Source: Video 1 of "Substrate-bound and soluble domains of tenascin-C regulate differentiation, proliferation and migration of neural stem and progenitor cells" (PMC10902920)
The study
The authors present fibronectin type III domains of the matrix protein tenascin-C (A1D, CD, A124BCD, 78), fused to a human IgG Fc fragment, to mouse neural stem/progenitor cells, either coated on the dish or dissolved in the medium, and study differentiation, proliferation and migration.

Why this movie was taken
It is the example for coated A1D in the migration assay. Cells from embryonic day 13 mouse cortex, grown as neurospheres and dissociated, sit on poly-L-ornithine plus A1D (25 µg/ml) with EGF, FGF2 and heparin. Single panel, transmitted light, no fluorescence. The green line is the path of a manually tracked cell, drawn in ImageJ. Imaging began about 2 h after seeding, one picture every 6 min for 96 h; the 961 frames fit this, but only about half are distinct, so the real interval between distinct images is unsure. No clock or scale bar; 0.645 µm per pixel was used for tracking, but this file may be resized.

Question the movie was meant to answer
How, and how far, do the cells move on coated A1D over four days?

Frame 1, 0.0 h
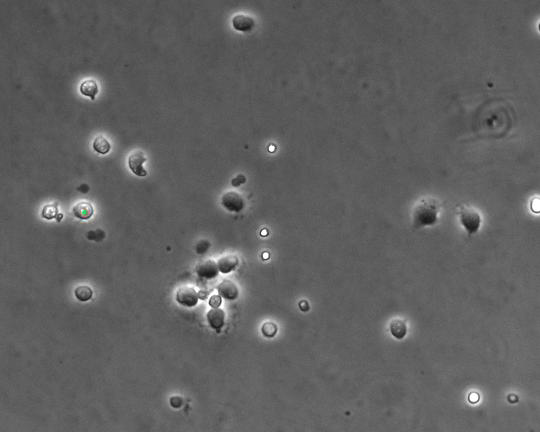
These are neural stem/progenitor cells from embryonic mouse cortex, recently separated from neurospheres and now settling singly on a flat substrate. The polycationic poly-ornithine holds them through their negatively charged surfaces, while coated A1D offers a piece of tenascin-C, a matrix protein of the germinal zones where such cells normally live. To crawl, a progenitor must extend an actin-driven process, grip the substrate through receptors, and pull its soma forward by myosin contraction. EGF and FGF2 keep the cells cycling and favour the undifferentiated state, so division may interrupt movement. The experiment asks how far cells travel on this coating; with one condition shown, A1D's own contribution cannot be separated from that of poly-ornithine.

At this point the cells have attached but scarcely polarised. Most are still compact and rounded, with bright phase halos indicating thick, poorly spread bodies, and the tracked cell is one of these, its path still a single point. Some have begun to probe the substrate: several have a short pointed tip, and a few have a ragged fringe, probably early lamellipodia or filopodia. A loose group of touching cells may be incompletely dissociated or have met on landing. The small, highly refractile bodies are probably dying cells or fragments.

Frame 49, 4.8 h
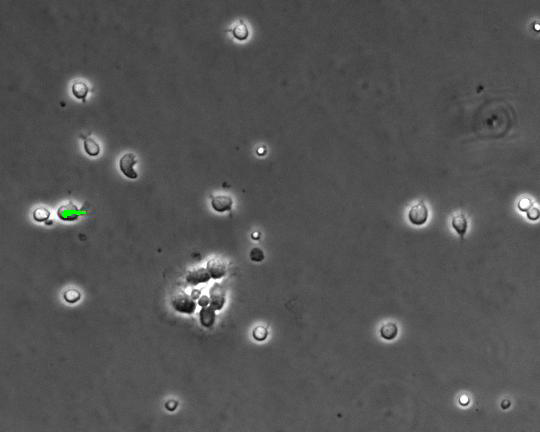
The progenitors are gripping and probing the substrate but hardly travelling. The tracked cell sends processes out on different sides and withdraws them, including one held at about 3–4 h and gone by 4.8 h, so protrusion works but no front lasts long enough to haul the soma. Much of its drawn path is stage drift, since isolated cells shift together in the same direction; the remainder brings it slightly closer to its neighbour. A previously fringed cell briefly extends several processes, then becomes compact again, suggesting that adhesions turn over before polarity stabilises.

The touching group draws closer together and its members flatten at their outer edges, probably through cell–cell adhesion and actomyosin tension. At the edge of the field, one round, refractile cell becomes two smaller touching ones between 4.0 and 4.8 h, probably a division, as expected with EGF and FGF2. A small refractile body turns dark and swells, probably a dying cell losing membrane integrity.

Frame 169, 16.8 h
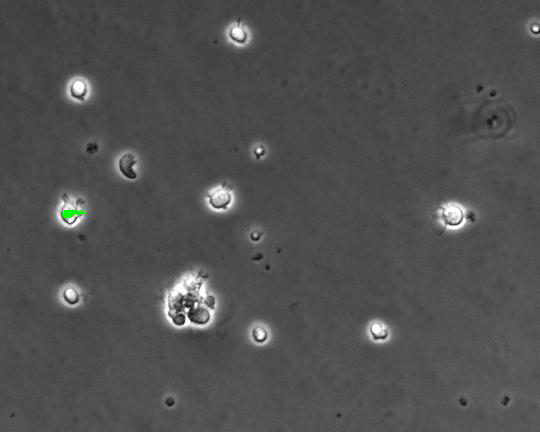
The population is thinning, and survivors keep hold of their dead neighbours. The tracked cell stays almost in place. Its neighbour remains a bright, separate cell until 8.6 h, slips beneath it at 8.8 h and is reduced to dark fragments by 9.0 h, so it most likely died on contact. The fragments stay on the tracked cell's rim, and another dark scrap beside the pair is drawn in by 9.8 h. Processes still change direction on the survivor.

Across the field, one cell stretches toward its partner and joins it between 7.0 and 8.0 h, so these cells can generate traction. Neural progenitors in suspension adhere irreversibly within about 5 s of filopodial or membrane contact (PMC3367915). Contact does not protect them here: the pair's smaller member is a dark remnant by 15.2 h, still attached to the survivor.

One of the two probable daughters at the edge of the field turns dark between 7.8 and 8.0 h, and its sister carries the corpse around its rim. A single cell withdraws its process, turns highly refractile by 10.8 h and is a shrunken remnant by 12.8 h, probably apoptosis. The kidney-shaped body is unchanged and probably not a living cell.

The larger group rounds into a tighter, fringed mound, suggesting that cohesion and contraction outweigh spreading. I see no clear division.

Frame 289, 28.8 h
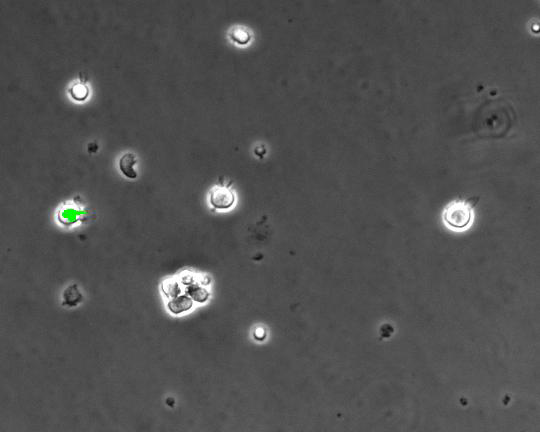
The surviving progenitors keep remodelling their surfaces but barely travel. The tracked cell still reshapes its short processes without leaving its spot, so its path thickens rather than lengthens, and a dark knob, probably debris from its dead neighbour, remains on its rim. The single cell beyond the kidney-shaped body alternates between a knobbly outline and a single thin process, again without moving on. Actin protrusion is therefore active; what is missing is probably stable polarity or enough adhesion for traction.

The centre cell and the former pair's survivor end rounder and larger, perhaps growing in response to EGF and FGF2, although reduced spreading could contribute. The survivor carries its dark neighbour around its edge until about 18.8 h and has lost it by 19.4 h, whether by shedding or engulfment.

The group loses its fringe and becomes a compact cluster of distinct, rearranging cells, as if cohesion now outweighs substrate adhesion. A dark body sits on its flank from about 17.6 to 21 h, probably a dead member. Two adjoining profiles at 20.0–20.6 h become one bright profile by 20.8 h, the reverse of what a completed division would show.

Meanwhile, two single cells become dark remnants, by 19.0 h and 26.4 h. A smaller body darkens, then disperses by 25.6 h, consistent with lysis.

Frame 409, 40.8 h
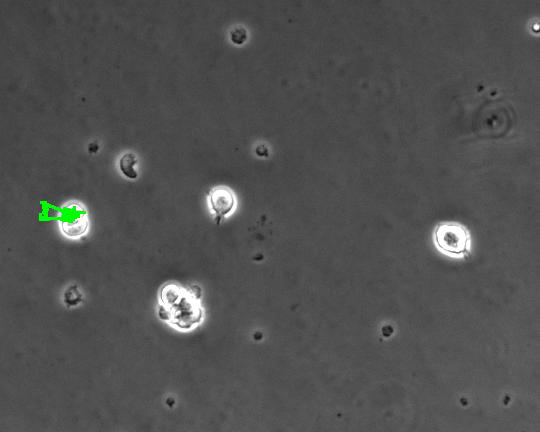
Loose cells now travel fast, apparently carried, while gripping cells only shuttle. The single cell beyond the kidney-shaped body leaves after 33.0 h, covers about four cell diameters by 33.6 h, then rests mid-field until 36.8 h. From 37.0 to 37.6 h it crosses the field at three to four diameters per 12 min, and another cell dragging a dark body follows on a nearly parallel course at the same pace. Two separate cells moving in step points to fluid drift. The first lodges near the far edge and is gone by 38.6 h.

The tracked cell behaves differently. It changes processes, sheds its dark knob by 32.8 h, and steps about one body diameter toward a long new process between 33.2 and 33.4 h, opposite to the drifting cell. It steps back between 35.2 and 35.4 h. Brief traction followed by recoil fits.

The far-right progenitor is smooth and round at 36.4 h, two equal touching spheres at 36.6 h and one ragged body at 36.8 h. This could be cytokinesis that reversed, or daughters stacking on each other. The centre cell breaks into lobes at 38.6 h, then is single and blebbing.

Death continues: the small refractile cell is dark by 32.8 h, the uppermost cell between 36.6 and 37.0 h, and dark bodies appear on the cluster by 37.2 and 38.2 h.

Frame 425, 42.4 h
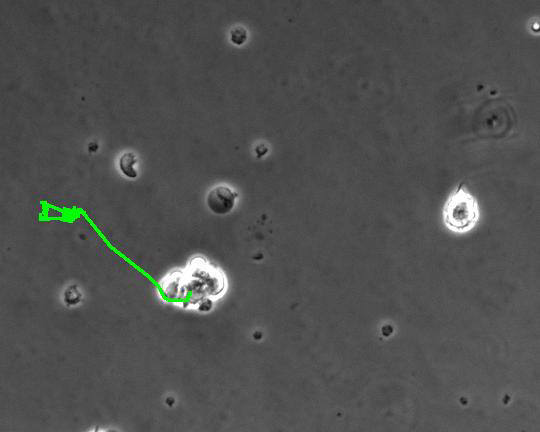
The tracked progenitor abruptly leaves the place it has held for almost two days and joins the cluster. It is knobbly at 41.1 h and smoother and elongated at 41.6 h. At 41.8 h it is part-way across with a short dark process to one side, and by 42.0 h it has covered about three body diameters and touches the cluster. That is very fast for crawling that must build and release adhesions, yet slower and more oblique than the free drift of loose cells at 37 h. A weakly held cell may have slid, been carried, or contracted along a process too thin to see, so this jump alone is poor evidence of A1D-driven migration. The enlarged cluster then rearranges and shifts, carrying the path with it, so cell–cell adhesion probably now governs the tracked cell's position. Its individual boundary is uncertain.

The centre cell dies between 42.0 and 42.2 h, losing its refractility to become a smooth, dark sphere with an off-centre dense mass, as expected if its membrane fails and its contents dilute. Its earlier enlargement came while it was still refractile, so swelling at death does not account for that.

The far-right cell wanders about a diameter and ends with a tapered process. Another cell appears at the lower edge.

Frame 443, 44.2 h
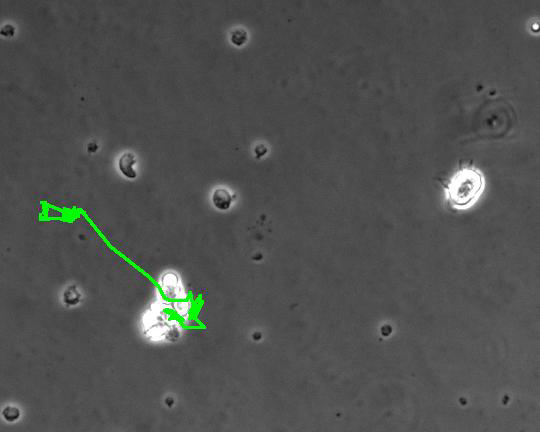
The cluster behaves as a set of cohesive but weakly anchored cells: its members swing past one another while the group stays together. Its upper round cell remains nearly in place and the larger lobe pivots around it, stretched away to one side at 42.7 h, folded beneath by 43.3 h, and on the opposite side by 43.6 h. Cell–cell adhesion and cortical contraction probably drive this, with one member serving as the anchor. Fine processes at 43.9 h show that some members still probe the substrate. The tracked path therefore mostly records rearrangement within the cluster, and I can't verify which member it follows.

The far-right progenitor works alone. It repeatedly replaces processes on different sides and advances less than a body diameter, mostly between 42.7 and 43.0 h, ending oval with several fine filopodium-like processes. Protrusion remains more active than net migration.

The dead centre cell shrinks by about a third in diameter by 43.3 h, consistent with a leaky, swollen corpse collapsing.

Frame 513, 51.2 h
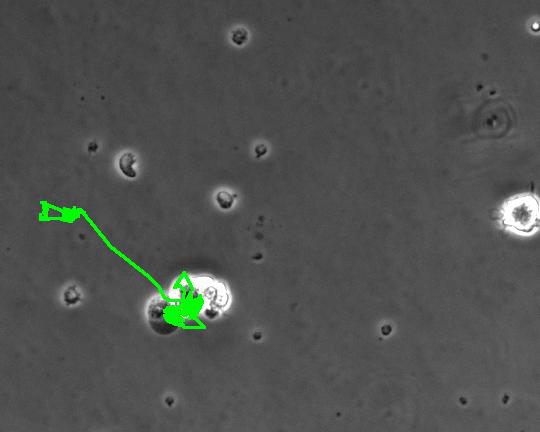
The far-right progenitor pinches into two lobes and becomes one again, while the cluster appears to lose a member. The progenitor is elongated with two granular interiors at 46.2–46.4 h, rounded again by 46.6 h, then two equal lobes at 49.0–49.2 h and a single body by 49.6 h. Cytokinesis that reverses could do this, leaving a cell with two nuclei; two tightly adherent cells that unstack and restack could too, and nuclei cannot be seen here. Between these episodes it replaces processes on changing sides with little net travel. It then shifts toward the side where it had held a looped process, consistent with traction, but from 50.4 to 51.2 h it reverses and goes about two diameters the other way. This could be a fast crawl or partial detachment.

The cluster's cells regroup from an elongated chain into a compact mass by 46.5 h, then separate into lobes again by 48.9 h, as expected if they hold each other more strongly than the substrate. By 51.2 h one edge is a smooth, dark sphere with a dense mass inside, as the centre cell was when it died, so membrane failure after 50.0 h is likely. The tracked path stays within the cluster, its last excursion leading away from this sphere; whether the tracked cell survives is uncertain.

Two dark bodies along the opposite edge of the field disappear, probably detached.

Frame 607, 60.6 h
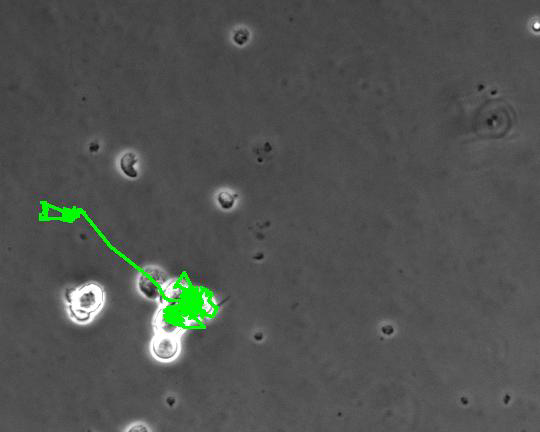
The cluster's living cells keep rearranging while carrying what is probably their dead neighbour. The dark, grainy sphere stays attached but changes sides, from one flank at 52.8 h to the opposite end at 54.3 h and back by 55.9 h. It never regains a living cell's refractility, which supports the earlier death. The living cells bristle with fine processes, so actin protrusion continues, but the tracked path only thickens after a short loop by 52.8 h, giving almost no net migration.

Between 60.4 and 60.6 h the cluster opens from a compact mass into a chain ending in a smooth, round, bright cell. This could be mitotic rounding, a new arrival or weak attachment; no division is visible. A large, lobed living body, one cell or a small group, enters from the nearby edge at 59.8 h, and by 60.2 h it has come to rest over the ragged remnant beside the cluster. That pace favours drift over crawling, as for the loose cells at 37 h, and the arrest shows that contact can stop a drifting cell. Another cell appears at the lower edge.

The far-right progenitor crosses the field's edge by 55.9 h. A small remnant breaks into fragments by 57.5 h, consistent with late disintegration.

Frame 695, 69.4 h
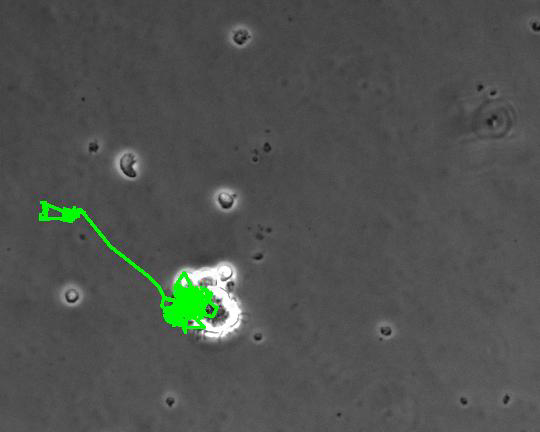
The cluster takes in its large neighbour and later loses its dead cells to drift. The neighbour has small round bodies on its rim at 62.1 h, either blebs or attached cells. It stretches beside a reaching lobe of the cluster at 63.6 h and is gone by 63.8 h, so the two probably merged then. Mutual traction could explain this, as could chance contact between weakly held bodies. The remnant it had covered stays in place but has changed, from a ragged dark body to a smaller, smooth one by 62.0 h, as if loose dead material had been pulled off or engulfed.

A second smooth, swollen sphere joins the grainy dead one at 65.0 h, suggesting another membrane failure. Both ride around the rim until 67.2 h. At 67.4 h both are free on the substrate, by 67.6 h they have travelled roughly three to five diameters in the same general direction, and by 68.0 h they have left the field. They were shed and carried away, not engulfed, so the cluster's hold on dead cells can break. The remaining cells compact into a mound with fine processes, so some stay active, but the tracked path merely thickens.

I see no daughter pair from the round chain-end cell, so mitosis remains unsupported. A small refractile cell at the edge turns dark by 63.2 h, probably dying.

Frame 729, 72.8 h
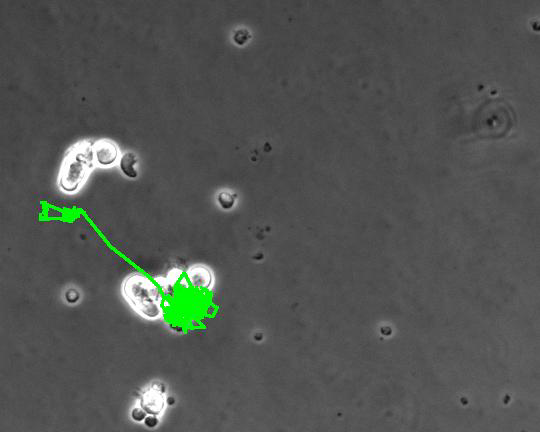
Multicellular groups are now moving as cohesive, weakly anchored units. Two come in from the edge nearest the track's start by 71.1 h. The upper one changes shape as it travels, covering roughly two to three cell diameters between 72.2 and 72.8 h and ending beside the kidney-shaped body. The lower one brings along small dark bodies, probably dead cells or fragments, so adhesion again seems to couple living and dead cells. Attached remnants stay put, which rules out stage movement. Such speed could come from brief collective traction, but rolling or fluid drift over a weakly gripped coating is more likely, since loose dead cells crossed the field faster still at 67.4–67.8 h.

The tracked cluster shifts toward the newcomers and loosens from a compact mass into lobes, including a large oval cell and a round one. A dark, grainy body appears on its far flank from about 70.4 h. The two swollen corpses had already left the field, so this is other dead material, newly exposed or newly formed. A long thin process extends past it at 71.2 h and is gone by 71.4 h, another brief hold on the substrate. The path hardly grows, so it captures little of this movement. No division is resolvable.

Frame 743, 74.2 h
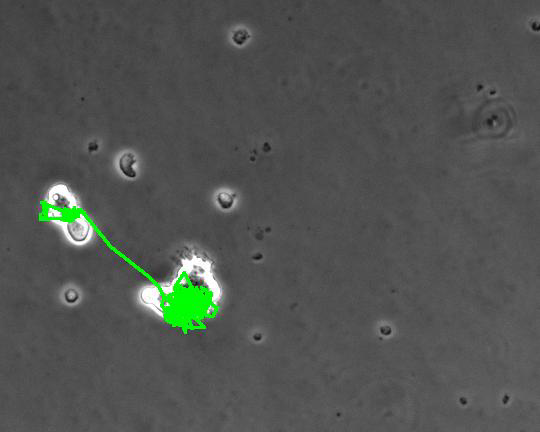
The multicellular groups stay cohesive but grip the substrate only intermittently. The upper group swings around its round cell while that cell touches the kidney-shaped body, then leaves it and travels about two cell diameters between 73.3 and 73.5 h, before mostly pivoting at the track's starting place. The kidney-shaped body stays put, and an old dark remnant that the group had covered is uncovered in its original place, so contact does not always produce lasting adhesion. The lower group leaves the field by 74.0 h. These groups move in different directions, which argues against uniform drift, but rolling or local flow remains possible.

The tracked cluster draws in its large oval cell by about 73.3 h, then reopens into a ragged, process-bearing mass and a smooth lobe, probably through cell–cell adhesion and cortical contraction. Two touching round profiles replace one at its upper end at 73.0 h but merge into the mass by 73.3 h. They could be daughters or rearranged neighbours; the far-right progenitor showed the same two-then-one sequence at 49 h, so a reversed division is another option. The path barely grows despite all this reshaping.

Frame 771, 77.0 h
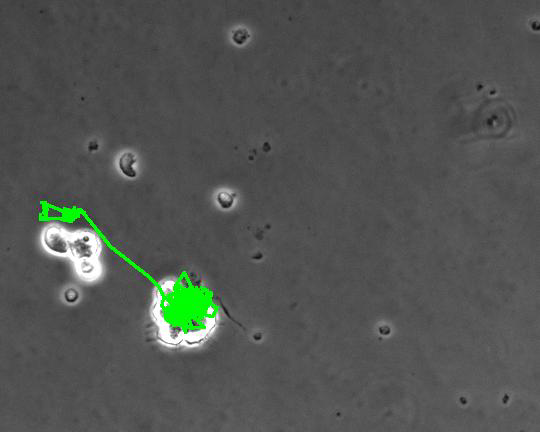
The tracked cluster stays cohesive and keeps probing, but its grip is still transient. It draws its smooth lobe into a compact mass by 75.1 h, then swings to one side at 75.6 h and the other at 76.1 h before returning. Dark, thin processes appear on different sides at 74.7 and 76.1 h. By 77.0 h a longer one reaches toward a small remnant, more than half the cluster's width away. It looks thin and flat enough to be gripping the substrate, either as a growing, neurite-like process or a retraction fibre. The tracked path barely changes.

The upper group pivots and reshuffles its cells near the track's start, then shifts below it between 76.5 and 77.0 h and opens into three lobes, without a resolvable division.

A round cell enters along the upper edge at 74.7 h and apparently crosses some eight to ten diameters per half hour, leaving by 76.1 h. Its unchanging shape and speed suggest passive drift, strengthening that explanation for the earlier jumps too.

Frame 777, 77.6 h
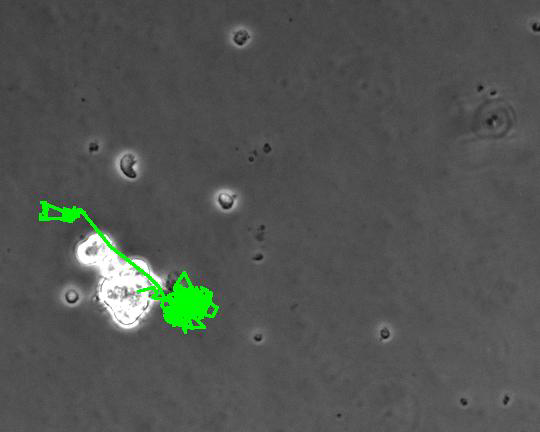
The tracked cluster releases its far-side hold and shifts into contact with the upper group, another case of cohesion outlasting substrate grip. Its long process is gone by 77.1 h without pulling the cells toward the small remnant, so any grip it had was brief. The cluster then moves the opposite way, by about its own width, mostly between 77.1 and 77.5 h, and the tracked path finally leaves its tangle, heading back toward its start.

Loss of that tether could have freed the cluster to recoil or be pulled by adhesions on its other side. Meanwhile the upper group pivots, folds into a compact triangle by 77.4 h, and by 77.5 h is joined to the cluster through a narrower bridge of cells. The cluster moves against the direction in which the loose round cell was carried at 75 h, which fits traction or recoil better than the prevailing drift, though a local eddy and chance contact remain possible. The grainy dark body shifts with the cluster's trailing side, probably still attached. Whether the contact lasts is not yet clear.

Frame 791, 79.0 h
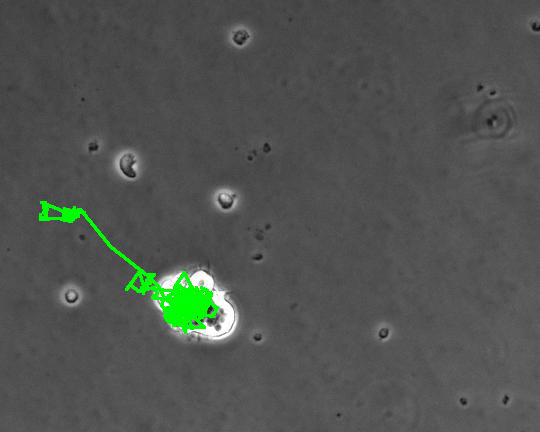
The two groups fuse into one aggregate, answering the open question: the contact holds for the rest of this interval. The narrow bridge shortens by 77.8 h, the lobes fold together by 78.1 h, and a compact mound has formed by 78.3 h. Cell–cell adhesion and cortical tension probably drive this by reducing exposed surface, as in neurosphere fusion.

The aggregate then moves as a unit. Between 78.8 and 79.0 h it shifts by roughly its own width, back over the site the tracked cluster had long occupied, while neighbouring remnants stay put. A surviving tether on that side could have pulled it back, but rolling or local drift is equally possible. The tracked path adds small loops and then returns to its tangle, so this excursion gives almost no net migration.

Dark, rounded bodies show inside the mound at 78.8 h and in its far lobe at 79.0 h; they may be enclosed dead cells. Fine processes persist at its rim, and I see no division. Another group appears briefly at the lower edge.

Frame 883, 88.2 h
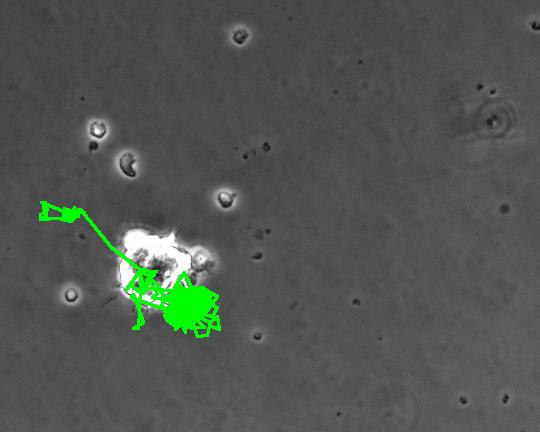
The aggregate stays cohesive but trades its compact form for a broader, knobblier one. It is still compact at about 82 h, then carries small round lobes around its rim, most clearly at 85.0–86.2 h, and a grainy interior. It may have taken in more cells or flattened as cortical tension relaxed; growth by division is possible, but I can't resolve any. The dark centre at 88.2 h could be enclosed dead cells.

It now swings rather than migrates: away from the track's start at 86.6 h, to the side of the long-dead remnant by 87.8 h, and back toward the kidney-shaped body by 88.2 h, each time by about its own width. Fine processes trail from its rim, so some grip persists, yet the tracked path gains only loops and a short branch.

Dead material is caught and released by the same drift. A grainy body appears beside the aggregate at 81.0 h, moves off, and lodges against a long-fixed remnant by 82.0 h. Both leave together between 84.4 and 84.8 h, so the clump may have torn the remnant loose. Separately, a two-part dark body that had sat on the aggregate's flank is left behind when the aggregate swings away at 86.6 h. A round cell drifts in at 80.6 h, lodges beside the kidney-shaped body by 81.4 h and stays, so it probably attached.

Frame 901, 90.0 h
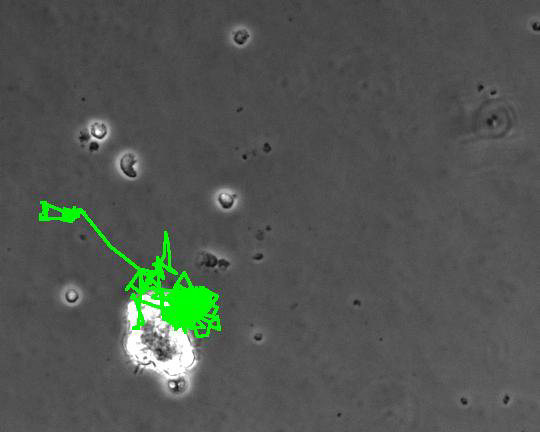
The aggregate holds together while pulling its outline in, but its grip shifts twice. Between 88.2 and 88.6 h it moves roughly half its width toward the kidney-shaped body and returns by about 88.8 h, as a body on an elastic tether might. Its rounded rim cells and lobes at 88.5–88.8 h are then largely drawn into a smoother mound by 89.1 h, probably through cell–cell adhesion and cortical tension. It stays nearly in place until 89.7 h. By 90.0 h it has moved about its own width away from the dead centre cell and elongated, with a round, grainy cell at its leading end and a few fine processes on its flank. Release of a rear attachment could allow such recoil, but rolling or local drift remains plausible. The tracked path's narrow out-and-back spike follows the first shift; the second is not yet drawn.

The two-part dead body beside the aggregate stays behind, so it was anchored to the substrate rather than carried. Other debris is mobile: a grainy clump appears near the kidney-shaped body at 89.4 h and settles against a remnant and round cell, probably by drift. I see no division.

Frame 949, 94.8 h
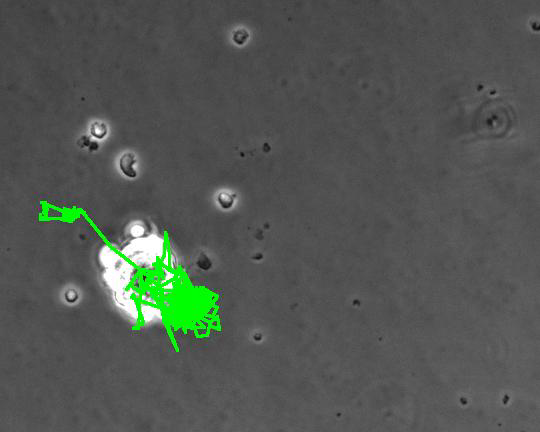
The aggregate stays cohesive and keeps testing its grip, but goes nowhere lastingly. By 90.8 h it is back by about its own width, still carrying fine processes on the side toward the dead centre cell. The path now has a spike marking the 90.0 h excursion.

From 91.6 h the cells mostly change shape in place. They stretch into a triangle by 92.4 h, as if tension acted between a few attachment points, then regain a rounder form by 93.2 h and push out a smooth lobe by 94.0 h. By 94.8 h the aggregate has shifted more than half its width toward the track's start, with rounded cells or blebs on its rim. Cortical contraction with changing adhesions is likely, though rolling or drift remains possible.

The aggregate passes over the two-part dead body, and only one dark piece is visible afterwards near the same spot. The smaller piece may have been carried off, engulfed or pressed into the other. No division is resolvable.

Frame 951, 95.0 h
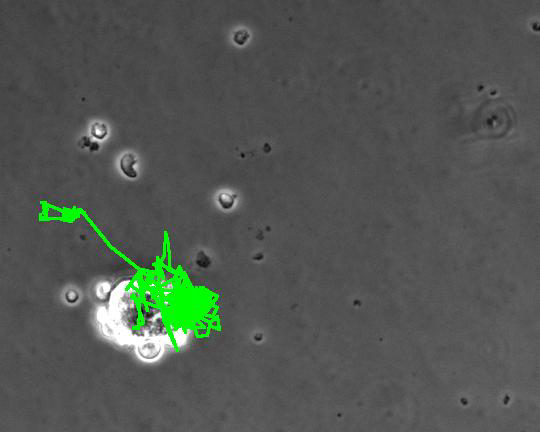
The aggregate swings and tips as one body, with cell–cell cohesion again outlasting its grip on the dish. Within about 12 minutes it shifts by nearly half its width, away from the kidney-shaped body, and goes from upright to broad. The round cell on its upper rim is gone from there, and a similar one now sits on the flank facing the small, round remnant of the cell that died on the first full day. If they are the same cell, the mass has rolled or pivoted about a remaining attachment, which is easier to explain at this speed than crawling; nearby remnants stay put. The path shows no clear extension.

A dark, grainy interior is now exposed. It may hold enclosed dead cells, as suggested earlier, but a thick mass turned to a new side could look similar. A smooth, swollen sphere with a visible interior bulges from the lower rim. It could be a large bleb or a cell beginning to lose volume control; it is not yet dark like the earlier corpses. I see no division.

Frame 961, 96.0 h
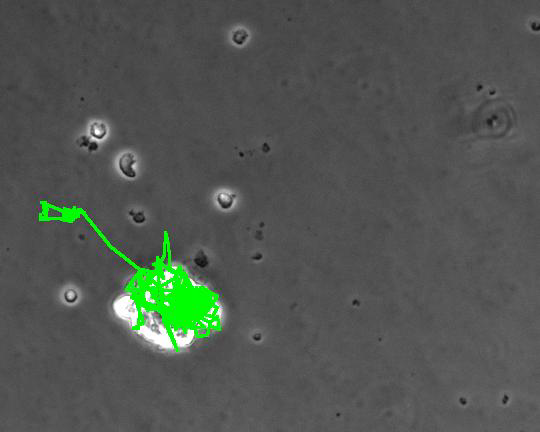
The aggregate ends the recording still cohesive and still swinging on a weak grip. The swollen sphere on its lower rim is replaced by a small pointed tag by 95.2 h. A bleb drawn back by cortical actomyosin would explain this, although rupture or rotation out of view could too, and I see no dark corpse. The mass changes shape with only a small shift until 95.5 h, moves about half its width away from the smooth old remnant by 95.8 h, and is partly back by 96.0 h. A round cell moves from that flank to the lower rim if it is the same cell, again suggesting rolling or pivoting. A dark clump near the track's start apparently travels several cell diameters toward the aggregate by 96.0 h, so local drift remains a real contributor.

Over four days, the tracked path is long, but its net displacement comes mostly from the jump at 41.6–42.0 h. Cohesion, death, drift and intermittent grip dominate here, and this movie alone attributes none of them to A1D.

